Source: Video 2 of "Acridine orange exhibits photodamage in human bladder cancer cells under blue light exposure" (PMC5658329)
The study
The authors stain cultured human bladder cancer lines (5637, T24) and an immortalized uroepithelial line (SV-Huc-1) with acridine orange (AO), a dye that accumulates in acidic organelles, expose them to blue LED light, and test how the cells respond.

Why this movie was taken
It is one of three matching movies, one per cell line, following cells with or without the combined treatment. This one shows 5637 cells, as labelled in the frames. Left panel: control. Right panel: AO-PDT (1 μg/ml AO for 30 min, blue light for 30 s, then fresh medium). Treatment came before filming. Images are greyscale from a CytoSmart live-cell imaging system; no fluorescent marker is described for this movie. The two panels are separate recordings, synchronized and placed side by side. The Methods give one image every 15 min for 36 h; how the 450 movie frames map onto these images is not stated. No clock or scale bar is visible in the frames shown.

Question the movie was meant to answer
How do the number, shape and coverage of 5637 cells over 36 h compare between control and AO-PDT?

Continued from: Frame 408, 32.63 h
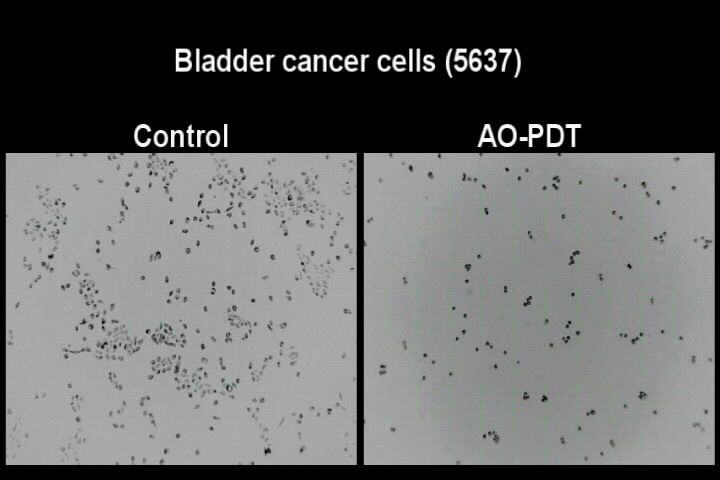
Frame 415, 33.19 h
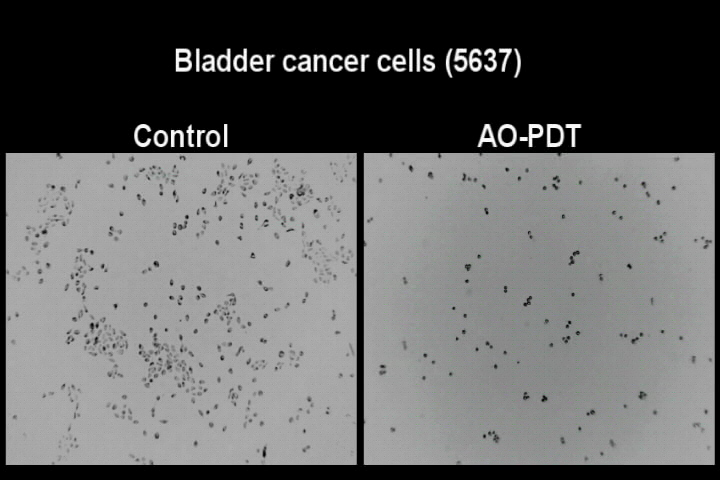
The untreated cells let two neighbouring groups fuse while a third is pulled apart and then regathers, so adhesion and traction still alternate locally. The compact central knot and the group just below it, separated by bare substrate at 32.63 h, form one cluster by 32.87 h. It is still together at 33.19 h, with cells spreading from its edges. Right of centre, a small clump opens into branched files by 32.87 h, then draws back into a looser knot, as if tethered cells recoiled when traction fell. The lower-left mass loses its outward file and rounds into a pale island, probably by drawing some cells in, although individual cells cannot be followed across such sparse images.

The dark, long-isolated cell keeps its elongated neighbour beside it, now trailing to one side, so this contact lasts at least half an hour. The cell has not visibly divided. The larger cluster comes from fusion, and total number stays near three times the start.

The treated bodies stay condensed and fixed.

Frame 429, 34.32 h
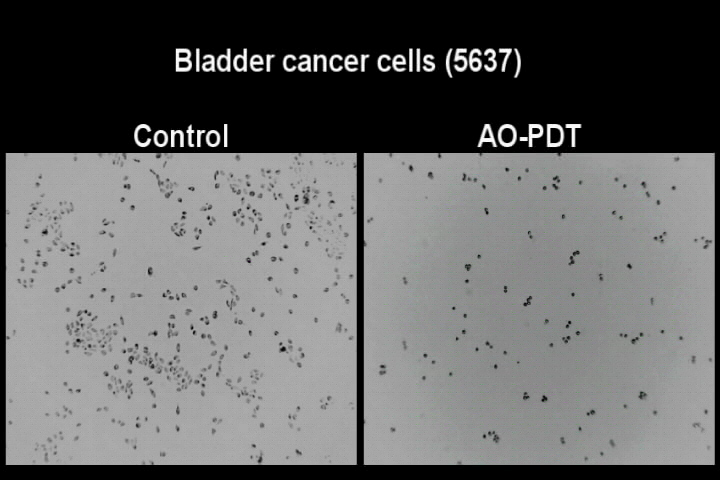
The untreated cells keep their two largest lower groups while reshaping both, and one isolated cell loses the neighbour it had gained. The fused group stretches into a diagonal band by 34.32 h without fully parting, so its merger has lasted over an hour, although its members are being pulled apart. The lower-left mass loosens by about 33.8 h, then packs into a rounder island, and the column above it breaks away and scatters toward the upper-left cells. Near the top, a file with a thin, taut spindle cell at its end draws up into a small cluster, as if tethered cells contracted. Such reversals fit traction and adhesion alternating locally.

The dark cell's elongated neighbour swings below it, still close at 34.16 h, and is gone by 34.32 h. This contact was therefore temporary, and the dark cell remains visibly undivided. Total number shows no further gain here, staying near three times the start, so rearrangement accounts for the changes in this interval.

The treated bodies stay condensed and fixed, with no recovery.

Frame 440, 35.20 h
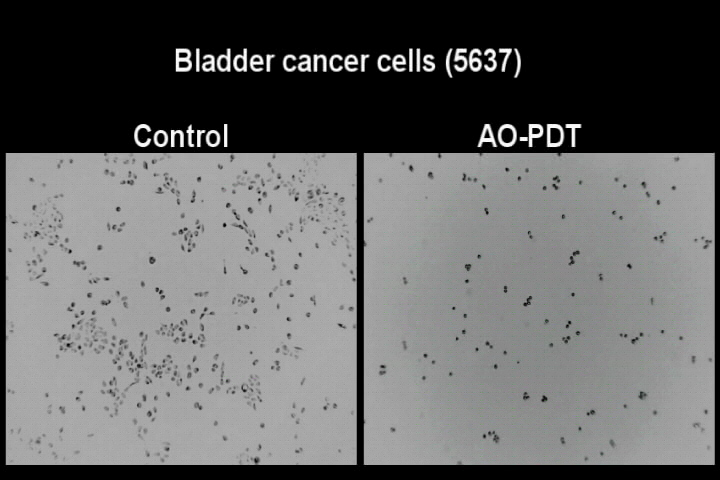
The untreated cells gather one new group while loosening older ones, so adhesion and traction still trade places locally within an hour. Scattered cells above the diagonal band draw together from about 34.6 h and form a compact cluster by 35.20 h. The lower-left island opens, and its cells now run almost continuously into the band, so the two largest lower groups are linking at their edges. The curved file right of centre straightens, then bunches into a small loose knot by 35.04 h, as if tethered cells pulled in. Above it, a loose group strings out into a diagonal file, with thin spindle cells left isolated below, probably polarized crawlers or cells just released from stretched contacts.

A large, round, dark-rimmed cell appears at the lower right group by 35.04 h. Mitotic rounding is possible, but no daughters follow by 35.20 h. Below it, a smaller round cell sits alone and motionless throughout. The dark isolated cell shifts only slightly and remains undivided. Total number stays near three times the start.

The treated bodies stay condensed and fixed, with no late recovery.

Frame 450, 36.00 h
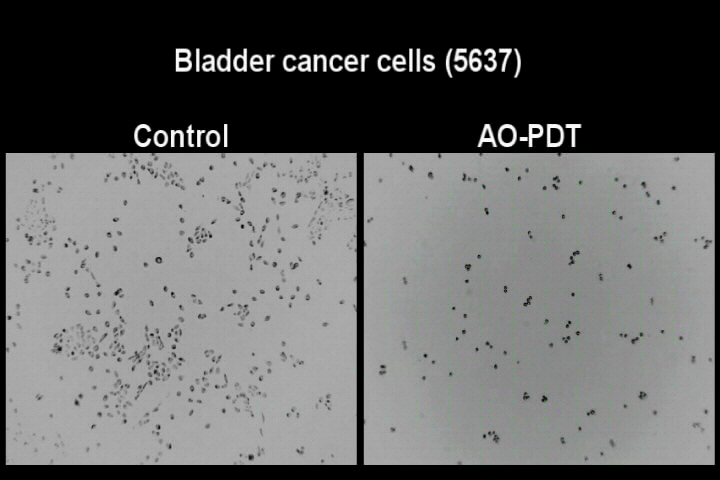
The untreated cells remain motile and dividing to the end, still trading one group for another. The loose group above the field centre draws into a tight knot by 35.76 h. The cluster above the diagonal band opens by 35.60 h, and its cells mingle with the band's inner part, which packs into a dense knot as the outer part scatters. The lower-left island persists but thins. The small round cell that had sat alone below the lower right group becomes a tight pair at 35.60 h and two elongated bodies lie at its place by 35.8 h, a very probable division followed by spreading. The dark isolated cell shifts slightly and shows a dark rim, undivided, and the large round cell in the lower right group is lost without identifiable daughters.

The treated bodies stay condensed and fixed, with no late recovery. They mostly mark their starting positions, and their number, about 115, is close to the original 120. The control rises from about 160 cells to about 480, a threefold gain that also holds in the middle of the field, so it comes mainly from division, with entry from outside contributing. Treatment abolished spreading and motility, and its lasting body count reflects attached remains, not survival.

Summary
5637 bladder cancer cells need working adhesions, actomyosin and energy to crawl, contact neighbours and divide; the movie shows these activities continuing in the control and absent after AO-PDT. Both populations begin sparse and mostly compact. By 4.57 h the untreated cells have travelled and regrouped. From about 13 h to 36 h they assemble files, knots and loose islands that repeatedly stretch, split and fuse, probably because traction and cell–cell adhesion are closely balanced. They also multiply: number rises from about 160 to about 480, doubling roughly every 20 h until about 31 h. Several lone cells give way to pairs with no neighbour close by, for example at 2.4, 13.7 and 35.6 h. Entry from outside the field contributes, but the middle of the field gains as fast as the whole.

The treated cells do not crawl from the first images. About half clearly turn pale, and most then become small and dark, half of them by 2.7 h and most by about 7 h, with rare stragglers condensing as late as 10–20 h. Thereafter they stay put without spreading or recovering. Damage spreading from photo-oxidized lysosomes would fit this delay, and the authors' companion dye recording shows 5637 cells losing vesicular acridine orange within half a minute. Direct DNA damage is an alternative known from HeLa cells [PMC8616321]. No oxidant or death marker is visible here, so both the route and the mode of death remain unknown.

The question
The contrast is clear. Control cells rise about threefold between 0.00 and 36.00 h: about 1.2-fold by 9 h, 1.5-fold by 17 h, twofold by 25–26 h and threefold by 31.5 h, then level off, perhaps partly because packed, pale cells overlap. They remain compact, oval or spindle-shaped. The area occupied by visible cell bodies grows from about 5% to 13%, never forming a sheet. Treated bodies start fewer, about 120, and stay nearly constant at 110–120. Their area falls slightly, from about 4.2% to 3.5%, as they condense to dense dots. Body count therefore understates the loss of viable cells. With thin lamellae unresolved, true coverage is uncertain. The movie contains about 125 distinct images, so at one per 15 min it would span nearer 31 h than 36 h, and rates carry that uncertainty. One field per condition, without AO-only or light-only panels, cannot show reproducibility or prove that the combination is required.

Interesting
First, untreated groups keep dissolving despite rising density, for example between 27.18 and 31.51 h. This could mean weak or immature junctions, and elsewhere 5637 cells migrate faster and form fewer and smaller spheroids than RT112 bladder cancer cells [PMC7764708]. I am confident of the remodelling but not its cause. Faster imaging with labelled E-cadherin, plus myosin inhibition, would test it.

Second, treated cells pale before condensing, at very different times, from about 1 h to about 20 h. Paling could mark swelling or flattening before collapse, and timing could reflect dye load. The sequence is fairly secure; the explanation is a guess, and focus may contribute. Measuring AO per cell, then imaging lysosomal integrity, caspase activity and membrane permeability, would test it.

Third, one dark, isolated control cell left of centre stays within a patch about four cell diameters across for the whole movie while the population triples. It hardly moves for the first 9 h, then shuttles back and forth, enlarges visibly and never divides. It could be arrested or polyploid. Its identity is fairly secure because it is usually alone, but its cell-cycle state is unknown. Nuclear labelling with a FUCCI reporter would distinguish these.

